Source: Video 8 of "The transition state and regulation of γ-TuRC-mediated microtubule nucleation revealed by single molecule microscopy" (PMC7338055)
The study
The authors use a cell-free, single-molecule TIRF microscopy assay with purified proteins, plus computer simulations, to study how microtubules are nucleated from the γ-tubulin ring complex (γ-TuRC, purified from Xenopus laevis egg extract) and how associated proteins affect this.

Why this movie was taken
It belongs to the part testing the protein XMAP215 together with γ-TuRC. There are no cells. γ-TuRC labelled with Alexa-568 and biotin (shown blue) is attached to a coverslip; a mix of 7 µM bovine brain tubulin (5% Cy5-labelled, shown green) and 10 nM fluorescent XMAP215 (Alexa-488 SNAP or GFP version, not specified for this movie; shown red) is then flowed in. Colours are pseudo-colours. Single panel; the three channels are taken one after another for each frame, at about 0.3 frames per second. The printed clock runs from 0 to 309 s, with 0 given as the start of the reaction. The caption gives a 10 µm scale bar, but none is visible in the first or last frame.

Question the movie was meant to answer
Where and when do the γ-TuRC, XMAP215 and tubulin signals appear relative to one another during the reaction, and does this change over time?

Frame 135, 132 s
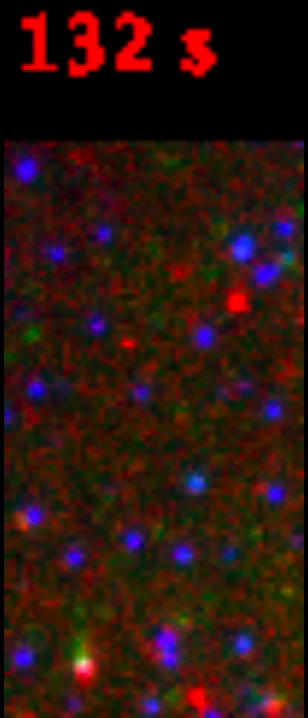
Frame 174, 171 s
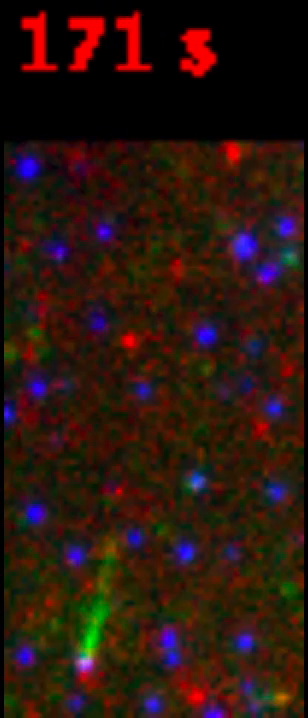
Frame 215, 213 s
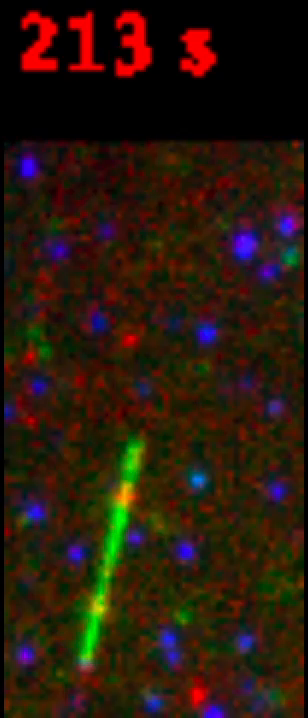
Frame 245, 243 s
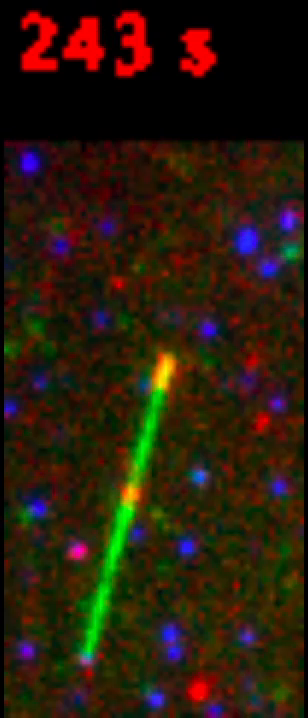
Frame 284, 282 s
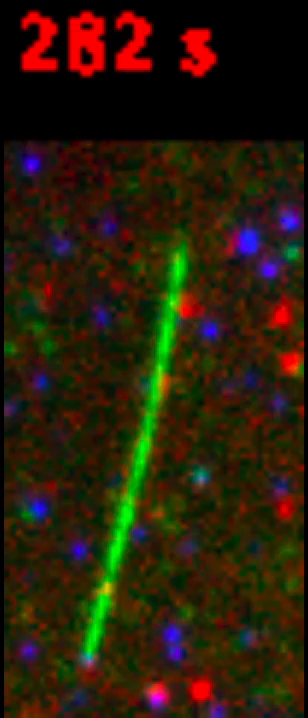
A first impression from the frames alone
Growth seems to speed up about twofold around the time XMAP215 becomes visible at the plus end. Seen: at 138 s the filament lies in plane and already spans a large part of its 183-192 s length, and it is cut by the field edge, so 138 s is a lower bound. My rough visual lengths give about half the mean speed from 138 to 192 s that they give from 192 to 282 s. Clear tip XMAP215 first appears at 177-183 s and is nearly continuous at 192-210 s. Established: XMAP215 speeds plus-end growth. Inference: the microtubule may start in a slow mode, with XMAP215 mainly at the base, and switch to a fast mode once XMAP215 loads on the plus end. The alternatives are residual tilt at 183-192 s, warming of the chamber after flow-in, and measuring error. This is one filament, and the later step-by-step match between tip signal and speed is poor.

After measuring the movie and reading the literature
Microtubule growth quickens, but XMAP215 loading not shown
The one microtubule in this movie (1 of 1) grows at least 1.4 times faster after about 195 s than just before, but XMAP215 was already clear on its tip some 15 s earlier, and 4 of 8 microtubules traced in a movie without XMAP215 also fitted better with a speed-up.

The test that would settle the cause, many filaments aligned to first tip XMAP215 with a matched control, cannot be run on these movies: only one filament shows both tubulin and XMAP215. What follows is 1 of 1.

Its speed-up is real in the pixels. From 168 to 192 s the tip advances 2.06 +- 0.08 px/s and from 192 to 282 s 2.80 +- 0.04. With hidden-tip frames removed, a two-line fit bends at 195 s; support is clear when started at 168 s and modest when started at 177 s, and unfiltered data to 309 s prefer a late slowing at 294 s instead. Before 168 s the filament swings about its base and its far end leaves the evanescent field, so lengths are minima. That makes early speeds upper bounds: at most 1.63 px/s from 138 to 189 s. The ratio is at least about 1.4, or 1.7 over the longer span. Twofold is compatible, not established, and an unseen pause could contribute.

The proposed cause is not supported. XMAP215 is clearly on the tip at 177-183 s while growth is slow, drops out at 189 s and returns strongly from 192 s, with the bend at 192-198 s. The return fits a causal reading; the first appearance does not. Later speed shows no significant relation to tip signal (rho 0.10 after 192 s; 0.37 over ten intervals), which is weak evidence either way. Red is hidden under bright green in this composite, so the dropout may be partly display. The slow phase, about 3-4 um/min on an approximate scale, already exceeds the roughly 1.1 um/min plotted for 7 uM tubulin alone. Growth without polymerase is therefore unlikely.

Elsewhere, speed bends are common. In Video 1, without XMAP215, 4 of 8 filaments fitted a speed-up and 4 a slowing; in Video 7, with it, 7 of 10 sped up and 3 slowed, or 4 and 3 when only well-supported bends are kept. The excess of speed-ups in Video 7 goes against a purely symmetric variation. The traces are automatic, some noisy, and neither movie is a matched control. Warming is not excluded: one of four Video 1 filaments traced from before 70 s sped up later.

Fig 7C plots this same filament without remark on speed. The nearest opened paper, PMC7280788, reports faster growth with chTOG as population averages. I read this as a real, probably ordinary speed variation in one filament, with its cause untested.

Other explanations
1. More XMAP215 gathering on the tip raised the speed: about 15%. For: the cluster at 195-204 s matches the bend; the intervals from 177 s trend positive (rho 0.37). Against: signal at 177-183 s without fast growth; neither correlation is significant.

2. A pause or short shrinkage while the tip was out of view, about 138-168 s: about 10%. It would lower the 138 s average but not the slower 168-192 s stretch.

3. Warming or another bath change: about 10%. For: time zero is the start of incubation at 33.5 C; in Video 1 one filament traced from 50 s speeds up at 161 s. Against: the other three traced from before 70 s do not speed up. Video 1 is 14 uM tubulin in another chamber, so not a matched control.

4. Measuring error or residual tilt: about 5%. Foreshortening is negligible (inference). Hidden tips make early lengths short, which overstates early speed up to 189 s, so correction would strengthen the difference. The exact bend time remains uncertain.

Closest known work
PMC7280788 (opened), nearest other paper: human gamma-TuRC with chTOG in TIRF; nucleation and plus-end growth rise with chTOG and saturate at a similar concentration. Same: polymerase speeds growth of gamma-TuRC-born microtubules. Differs: population averages in the passages read. Left as new: only the within-filament speed change in one filament, cause unknown.
PMC7338055 (source, opened): Fig 7C plots this filament; no two-speed phase reported.
PMC5999394, PMC4145800, PMC13541299 (abstracts only): XMAP215/Stu2 polymerase mechanism; no such switch in the abstracts.
Seven searches found no report of a delayed loading step; they match titles and abstracts only.

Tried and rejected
The speed-versus-tip correlation of a check used the base signal, and the frame filter in a check used tip XMAP215 instead of tip tubulin; both were redone in a check. From a check only window slopes and length bounds are kept.
Fits on all frames to 309 s put the bend at 294 s, driven by late dim-tip frames; the filter in a check was chosen after seeing this, so its dBIC is optimistic.
Video 7 traces at 7 uM are crowded and several fronts are unreliable.
Red is black beneath bright green, so XMAP215 on the filament is only semi-quantitative, and an absent tip signal such as at 189 s could partly be this display effect.
The native pixel size could not be recovered; the stills and kymograph of Fig 7C give about 16 and 13 um for the final length, so speeds in um/min are uncertain by about a fifth.

